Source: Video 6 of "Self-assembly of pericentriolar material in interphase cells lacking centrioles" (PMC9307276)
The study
The authors remove centrioles from cultured human RPE1 cells with the PLK4 inhibitor centrinone B (CentB), which blocks centriole duplication, and study how PCM, the microtubule-nucleating and anchoring material that normally surrounds centrioles, is organised and behaves without them.

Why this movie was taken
It tests a drug on PCM in a living acentriolar AKAP450 knockout (KO) cell. AKAP450 is the Golgi adaptor that recruits PCM proteins to Golgi membranes. Green is stably expressed GFP-CDK5RAP2, a PCM component; red is microtubules, labelled overnight with 100 nM SiR-tubulin. The two panels show the same cell, played side by side: left, before treatment; right, after 1 h in 5 µM dynapyrazole A (Dyna), an inhibitor of the microtubule motor dynein. Each recording is 350 frames taken 2 s apart, about 12 min; the printed clock is min:s and starts at 00:00 in both panels. Scale bar 5 µm.

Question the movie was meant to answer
How does the GFP-CDK5RAP2 signal behave over time relative to the microtubules, and does this differ, if at all, between the two panels?

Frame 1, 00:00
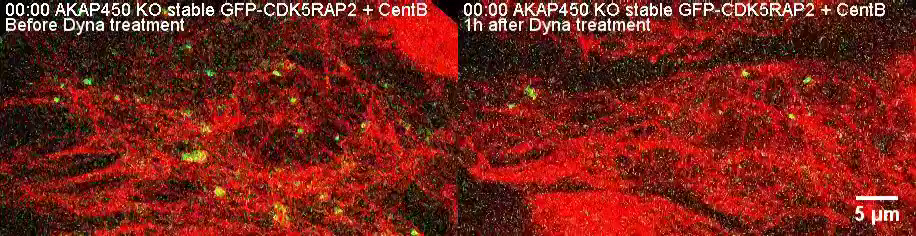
In this cell, pericentriolar material has lost both of its usual platforms. CDK5RAP2 normally sits in the PCM around centrioles, where it binds γ-tubulin complexes and helps nucleate and anchor microtubules. Centrinone B has removed the centrioles, and the AKAP450 knockout removes the adaptor that would recruit PCM to the Golgi. Any PCM assembly must now form in the cytoplasm. In other work, pericentrin links PCM to dynein, which walks toward microtubule minus ends, so dynein could carry small PCM particles along the lattice and gather them into larger clusters. Dynapyrazole A tests whether their movement and gathering need that motor.

Before treatment, GFP-CDK5RAP2 is dispersed in many small puncta across the cell, with a few larger aggregates, the most obvious beside the dark, probably nuclear, area. Many lie over or next to microtubules, although overlap in so dense a network does not prove attachment. The microtubules run mostly as long bundles along the cell, with no clear aster focused on one PCM site.

After an hour of inhibitor, the microtubule network is still dense, so tracks remain available. Fewer distinct puncta are visible, which could reflect a real change, bleaching or a different focal plane. One frame cannot show whether any punctum is moving.

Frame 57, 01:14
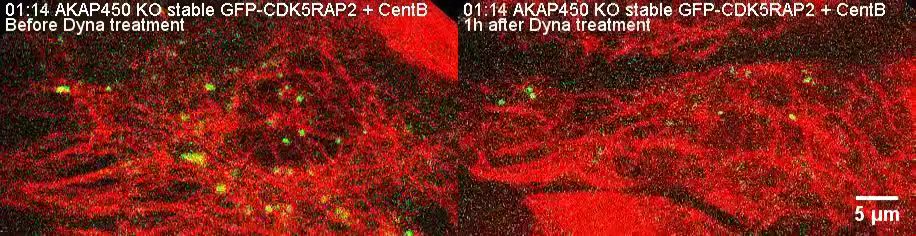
Without dynein inhibition, the small CDK5RAP2 particles are mobile, while the largest assembly stays in place beside the probable nucleus and changes only slightly in shape and tilt. Toward the left end of the cell, three or four scattered puncta draw together between 00:24 and 01:06 and by 01:14 lie as one bright, elongated body with a smaller punctum several micrometres away. This looks like the start of clustering, though tight apposition and fusion cannot be told apart here. Over the nuclear area, a punctum seems to split from one particle at 00:40, reach a second about 3 µm away within roughly 10 s, then sit beside it without merging. That pace would suit motor-driven transport along microtubules better than diffusion, but its identity is uncertain in this crowded plane.

After inhibitor, the main particles largely hold their positions despite abundant tracks; an outlying punctum at the left jostles to and fro by 1–2 µm, and one over the nuclear side dims without leaving its place. This early contrast fits dynein-dependent movement, but does not yet establish it.

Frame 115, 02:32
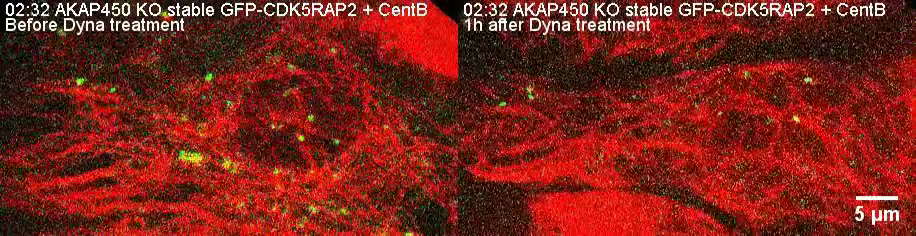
Without dynein inhibition, one CDK5RAP2 particle leaves a cluster and makes a round trip along the left end of the cell, so meeting does not yet mean lasting fusion. At 01:40 a punctum pulls out of the elongated body that I read as early clustering, runs about 4 µm outward by 01:50 and lies nearly 6 µm away by 02:08. It then reverses and travels about 6.5 µm back by 02:30, at up to roughly 0.8 µm/s, joining a weak punctum just nuclear-ward of its starting point. Runs and pauses in both directions along one path suit dynein and an opposing kinesin taking turns, or dynein switching between microtubules of opposite polarity; diffusion would not give such straight runs.

Below the large assembly, another particle shifts about 2.5 µm between 02:08 and 02:32 to lie alongside it without joining. The large assembly stays put, changing only in outline, perhaps because many microtubules tether it.

After inhibitor, the main puncta remain within about half a micrometre of their positions, although microtubules are still dense. The lasting contrast strengthens the case that particle movement needs dynein activity, not just tracks.

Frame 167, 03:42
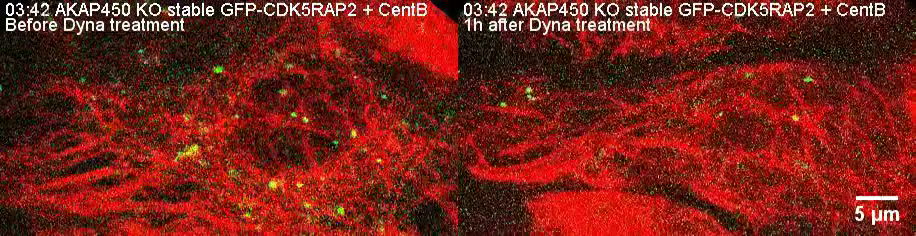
Without dynein inhibition, CDK5RAP2 transport is intermittent, carrying some particles outward and bringing others together. At the left end, the punctum that had just returned holds its place, steps about 1–2 µm outward from 03:06, then runs roughly 6 µm in 8 s between 03:16 and 03:24, close to 0.8 µm/s, to the edge of the imaged field. A bright punctum sits at that edge by 03:42, probably the same one. So straight and fast a run needs a motor; its outward direction could mean a kinesin, or dynein on a microtubule of reversed polarity.

Another punctum lingers a few micrometres from the largest assembly until 02:54, then travels about 5 µm along the lower margin of the nuclear area at roughly 0.2 µm/s. By 03:20 it meets a second punctum, and the two stay as one bright body to 03:42. Transport has thus delivered a particle into a cluster, away from the largest assembly.

The large assembly stays in place but shortens, then stretches and tilts by 03:42, as if pulled unevenly, though it may simply be turning in the plane.

After inhibitor, the bright puncta barely shift along a similarly dense network, again separating available tracks from actual transport.

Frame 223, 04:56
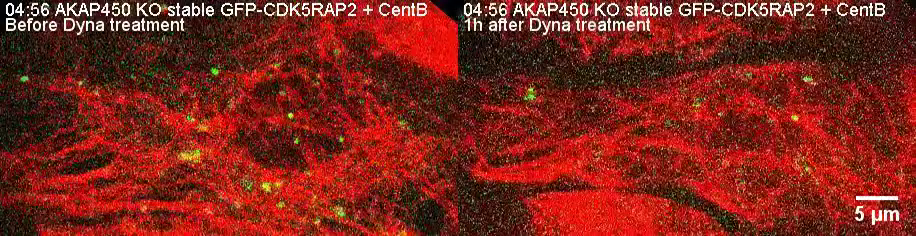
Before inhibition, CDK5RAP2 particles keep approaching and separating, and even the large PCM assembly can be pulled. By 04:44 it has swung about 2 µm toward the nuclear area and tilted the other way, then is back by 04:56, while its two small neighbours barely shift. That suggests a local tug and recoil on a loosely held assembly. Below the nuclear area, the body that had formed from two puncta resolves into a close pair, about 2 µm apart at 04:10 and 1.3 µm by 04:56: they stay together without fusing. Over the nuclear area, one member of another pair moves away by nearly 3 µm within about 6 s from 04:42, then stops. A punctum waiting at the far left edge stays there until 04:48, then travels about 3 µm inward by 04:56, as dynein would carry it if minus ends lie nearer the cell centre.

After inhibitor, most puncta hold still, but at the left an outlying one moves about 3 µm in steps from 03:52 and joins its brighter neighbours by 04:18. Mobility is therefore strongly reduced rather than abolished; residual dynein, another motor or diffusion could explain this exception.

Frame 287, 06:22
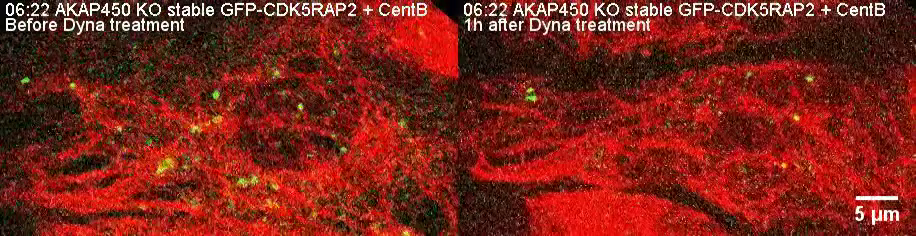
Before inhibition, even the largest PCM assembly now relocates rather than merely being tugged. It moves about 3 µm away from the nuclear area between 04:56 and 05:38, in at least two unequal steps, then mostly stays there, becoming shorter and more compact by 06:22. A nearby gap between microtubule bundles keeps its place, so cell drift is an unlikely cause; probably the motors pulling on different microtubules become unbalanced.

Meanwhile a small CDK5RAP2 punctum travels the other way, passing just below the assembly and covering about 3 µm toward the nucleus between 05:10 and 06:06 without fusing. Opposite courses this close suit tracks of mixed polarity or opposing motors, and again show that contact need not produce capture. Below the nucleus, the close puncta also spread to about 4 µm apart.

After inhibitor, the brightest puncta barely shift. A weak punctum appears abruptly at about 05:34 and then keeps its place to 06:22, which suits a particle coming into focus better than transport. The microtubules also rearrange much less from minute to minute than before inhibition, so the drug may still the tracks as well as the particles.

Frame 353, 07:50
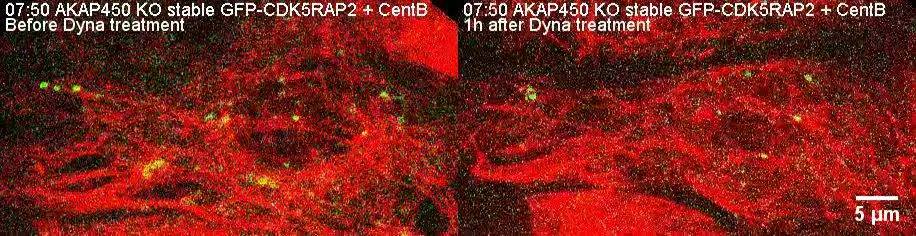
Before inhibition, CDK5RAP2 particles shuttle along one shared route between the nucleus and the left end of the cell, reversing at both ends. Out there, an outer punctum runs about 4 µm inward and joins another by 07:06. At 07:12 a third leaves the group beside the nucleus and covers about 11 µm outward in 8 s, at roughly 1.4 µm/s. After a stop of a few seconds it returns about 8 µm by 07:28, waits until 07:36, then runs outward again and by 07:50 queues behind the joined pair, which has meanwhile split. These speeds and reversals require motors. One direction probably uses dynein; the other uses a kinesin, or dynein on oppositely oriented microtubules in the same bundle.

Below the nucleus, puncta spread over about 4 µm gather into one elongated group, so clustering continues alongside dispersal. The large assembly shifts back and forth by about 2 µm and bends into an arc, consistent with uneven pulling on a deformable cluster.

After inhibitor, the brightest puncta stay put, but one weaker punctum moves about 2.5 µm toward the nuclear area in two abrupt steps after 07:06. Residual dynein or another motor may therefore still act.

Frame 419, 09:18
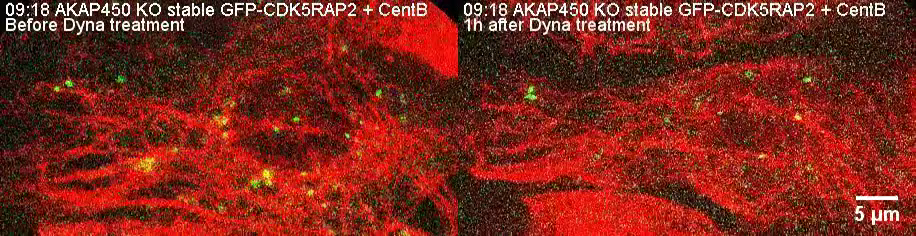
Before inhibition, CDK5RAP2 particles gather, separate and reverse course, so the shared route at the left end of the cell keeps carrying traffic both ways. The row there reshuffles, one member darting a few micrometres aside and returning, until all three close into one tight clump by 08:30–08:38. It loosens at once: from 08:40 one punctum pulls out toward the nuclear side, covering about 4 µm between 08:44 and 08:50 at roughly 0.6 µm/s before slowing, while two stay behind about 1.5 µm apart. Dynein and a kinesin alternating on one bundle, or dynein switching between oppositely oriented microtubules, could explain both directions. The puncta evidently adhere too weakly, or are pulled too hard, to stay merged.

Below the nucleus, the elongated group rearranges by about 08:22 into a bright, compact focus with two close neighbours and then keeps that form, a longer-lived cluster. The large assembly changes from an arc to a compact form but shifts only about 1 µm.

After inhibitor, the main puncta stay put, the left group merely jostles within about a micrometre, and the earlier creeping punctum makes little further progress. Small local motion therefore survives without sustained transport.

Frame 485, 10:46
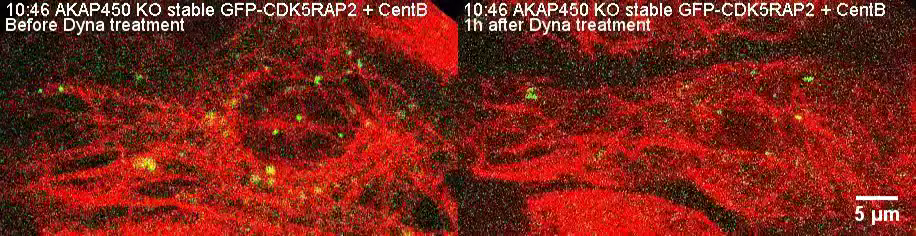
Before inhibition, one CDK5RAP2 punctum makes the longest journey so far, from the left end of the cell to the far side of the nucleus. It leaves its neighbour at 09:18, covers some 7 µm toward the nucleus, slows from about 09:28, then crosses roughly 10 µm in 6 s from 09:38. Without stopping at the group beside the nucleus, it apparently skirts the upper nuclear margin for another 9 µm by 10:46, more slowly and with a near pause around 10:16. The total, near 30 µm, suits a motor-bound particle passing between microtubules, perhaps slowing where they cross. Dynein could drive the inward part, but direction alone cannot identify the motor around the nucleus. Two puncta over the nuclear area barely move meanwhile, so not every particle is engaged in transport at once.

Below the nucleus, three puncta keep nearly constant spacings of 1–2 µm. The large assembly shifts by about a micrometre and bends again; its small neighbour approaches, then retreats without joining. Attraction or tethering therefore maintains proximity better than it produces lasting fusion.

After inhibitor, the bright puncta keep their positions and the left group stays together, with no comparable run. This strengthens the case that dynein supports long-range CDK5RAP2 movement.

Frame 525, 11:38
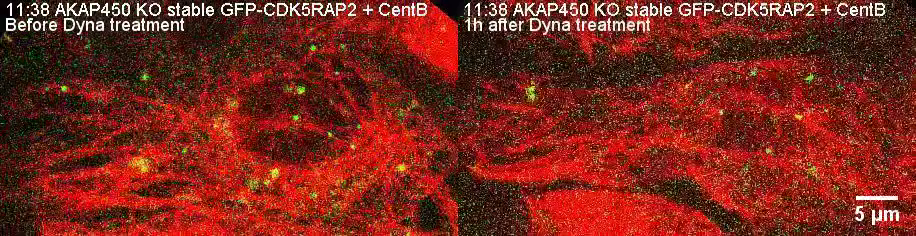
Before inhibition, transport remains selective and stop-and-go to the end of the recording. One CDK5RAP2 punctum outside the upper nuclear margin waits until about 11:12, then travels roughly 3–4 µm toward the left end of the cell by 11:34 and stops. Another holds at that margin until 11:22, then slips about 2 µm over the nuclear area within 8 s; by 11:38 it lies against a second punctum, still unfused. A third, nearer the middle of the nucleus, barely moves, while its neighbour disappears after 11:02, perhaps leaving focus. The group below the nucleus stays together, and the large assembly shifts less than a micrometre.

After inhibitor, the bright puncta stay in place and the microtubules remain much stiller than before treatment. Losing runs in both directions fits dynein as the main driver: at this dose the same drug slows lysosomes both ways (PMC5478271), because opposing motors often depend on each other (PMC11996680). Purified dynein also slides microtubules (PMC3762337), so some puncta may previously have ridden on moving tracks. Without a vehicle-treated cell, imaging stress cannot be excluded here. Because some groups persist while other meetings end, dynein probably brings PCM together while other bonds decide whether it stays.

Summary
With centrioles gone and the Golgi route removed by AKAP450 loss, PCM persists as cytoplasmic CDK5RAP2 particles among dense, mostly unfocused microtubules. Before inhibition, small puncta alternate between waiting and fast, straight runs, often at about 0.5–1.5 µm/s, and reverse on shared routes. One leaves a cluster at the left end at 01:40, returns by 02:30, then probably runs to the edge of the field by 03:24. Another shuttles about 11 µm out, 8 µm back and out again at 07:12–07:50. A third travels nearly 30 µm from the left end and around the nucleus at 09:18–10:46. Most meetings end in separation, but a group below the nucleus, begun when a transported punctum meets another at 03:20, opens and closes and then settles as three close puncta from about 08:22. The largest assembly tilts, bends and ends roughly 6 µm farther from the nucleus. After an hour of dynapyrazole A, the brightest puncta end within about 1 µm of where they began, with rare short moves (by 04:18, after 07:06), and the microtubules themselves are stiller. Dynein activity therefore probably powers most PCM transport, while separate adhesive bonds decide what stays together.

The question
Before treatment, CDK5RAP2 puncta lie on or near microtubules and make intermittent runs in both directions, meeting and separating, while the large assembly deforms and relocates. After inhibitor, dense microtubules remain, but the main puncta stay nearly fixed: about 8% of tracked puncta move more than 1 µm in 30 s before, and about 0.1% after. The movie clearly shows this difference, but only partly answers its cause. In the study's nocodazole movie of another AKAP450 KO cell, puncta also run before treatment and almost stop once microtubules are gone, so movement needs the tracks. Here the tracks persist but rearrange less, so lost particle transport and stilled microtubules are not fully separated. Movement shows no steady decline during the untreated recording, which argues only weakly against imaging damage. This is one cell, imaged untreated first, without a vehicle control, and fewer puncta are visible afterwards. No stable central gathering appears before treatment.

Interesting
1. Some puncta touch, then separate within seconds (08:30–08:50), while the group below the nucleus, and the left group after inhibitor (including the punctum that joins by 04:18), stay together for minutes without rounding into one body. PCM may be a weakly adhesive or gel-like material whose cohesion does not need continuing dynein activity, though immobile particles may simply stay neighbours. Moderate confidence for weak adhesion, low for independence from dynein; test with photobleaching, two-colour photoconversion and inhibitor washout.

2. Runs and reversals in both directions largely disappear after inhibitor. Dynein may use microtubules of mixed polarity, or kinesin-driven runs may depend on dynein, as reported for other cargoes (PMC5478271, PMC11996680). Other work finds CDK5RAP2 itself associated with dynein–dynactin (PMC3714271). Moderate confidence; track particles against EB3 comets marking plus ends, and deplete dynein and candidate kinesins separately.

3. The microtubule network changes shape much less per minute after inhibitor, throughout both recordings. Dynein may normally pull or slide microtubules in these acentriolar cells, and some PCM may ride on moving tracks. Longer exposure to SiR-tubulin, cell stress or a different focal plane could also contribute. Low to moderate confidence; repeat with a vehicle control and tagged tubulin, and follow marks on single microtubules together with PCM.

